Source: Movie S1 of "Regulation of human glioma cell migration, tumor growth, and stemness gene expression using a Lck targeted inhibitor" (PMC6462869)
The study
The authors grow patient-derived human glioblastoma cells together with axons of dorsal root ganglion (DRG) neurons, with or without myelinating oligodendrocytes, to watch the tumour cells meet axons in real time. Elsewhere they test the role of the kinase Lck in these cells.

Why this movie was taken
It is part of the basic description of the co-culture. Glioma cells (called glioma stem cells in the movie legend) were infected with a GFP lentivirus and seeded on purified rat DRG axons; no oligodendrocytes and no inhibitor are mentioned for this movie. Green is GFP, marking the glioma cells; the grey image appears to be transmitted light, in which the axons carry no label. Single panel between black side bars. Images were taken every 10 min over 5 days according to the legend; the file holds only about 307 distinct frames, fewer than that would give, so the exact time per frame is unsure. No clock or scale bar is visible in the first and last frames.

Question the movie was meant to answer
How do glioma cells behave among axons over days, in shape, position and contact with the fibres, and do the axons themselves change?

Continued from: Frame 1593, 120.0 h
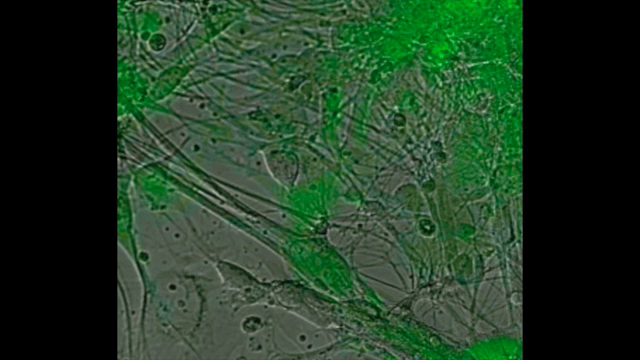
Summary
Axons adhere into tension-bearing fascicles, and glioma cells use them as one adhesive surface among several, probably gripping with adhesions and releasing their rear by actomyosin contraction. GFP-positive cells first occupy one fibre-dense corner. Their processes cross the main fascicle by about 20 h, and a second hub at its far end fills with GFP from about 30 to 50 h. GFP-positive area rises from about 10% to 61% of the field, although cells also brighten until about 45 h, so stronger expression adds to real spreading. Cells follow the fascicle, fan off it (88 h), compact again (94 h) or cross it (104–110 h).

The axons rearrange meanwhile. The bed and main fascicle move toward the open area by nearly a fifth of the field width by about 62 h, while a thin free axon there stays almost fixed, so this is tissue movement, not stage drift. A strand peels off the fascicle as a glioma process crosses it (47–53 h), and fibres gather into star-like foci (35 and 65 h). The fascicle persists. Unlabelled cells also spread, contract and attach to fibres. Times are approximate because the frame interval is uncertain.

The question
The movie answers this partly. Glioma cells stay dynamic for days, alternating between rounded, fan-like and spindle shapes, and probe axons with thin processes. They follow axons (66–71 h), cross them (104–110 h) and spread beside them (88 h), so contact guidance is real but reversible. In brain slices, human glioma stem cells also migrate along axon bundles (PMC6503361).

The axons clearly change: they bend, peel apart, converge, lose connections and move as a bed. The best evidence that glioma cells contribute is at 46–54 h: the outer strand begins to leave the fascicle when a GFP-positive pseudopod crosses it, along the same path. This agrees with the authors' legend, which describes pulling of individual axon fibres. Elsewhere the cause is unresolved, because unlabelled cells also pull, no axon-only control is shown, and transmitted light cannot separate growth from displacement. Overlap limits tracking, and molecular mechanism is untested.

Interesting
First, the pulled strand did not snap straight when its link failed near 54 h; its bow persisted while the fascicle moved toward it. Axon bundles balance tension against adhesion (PMC5478281), so the pull may unzip one strand and friction or cross-links may hold it. I am confident of the timing, less so that the link was a glioma process. Membrane-labelled glioma cells, sparsely labelled axons and laser cutting of single processes would test it.

Second, the axon focus formed as a glioma cell merged with the knot (61–65 h) but persisted after its GFP moved away (68–71 h). Glioma traction might leave lasting axon architecture, or axons and unlabelled cells might hold it. I am confident of the persistence, not the cause. Ablating the glioma cell, or inhibiting its contractility alone, would test this.

Third, a glioma cell rounded at about 67 h, stayed one undivided GFP-positive sphere for some 32 h, then lost its GFP between 99 and 101 h, leaving a smaller ring. Prolonged mitotic arrest or stress ending in death is likely. Histone and membrane reporters with a death dye would distinguish these.

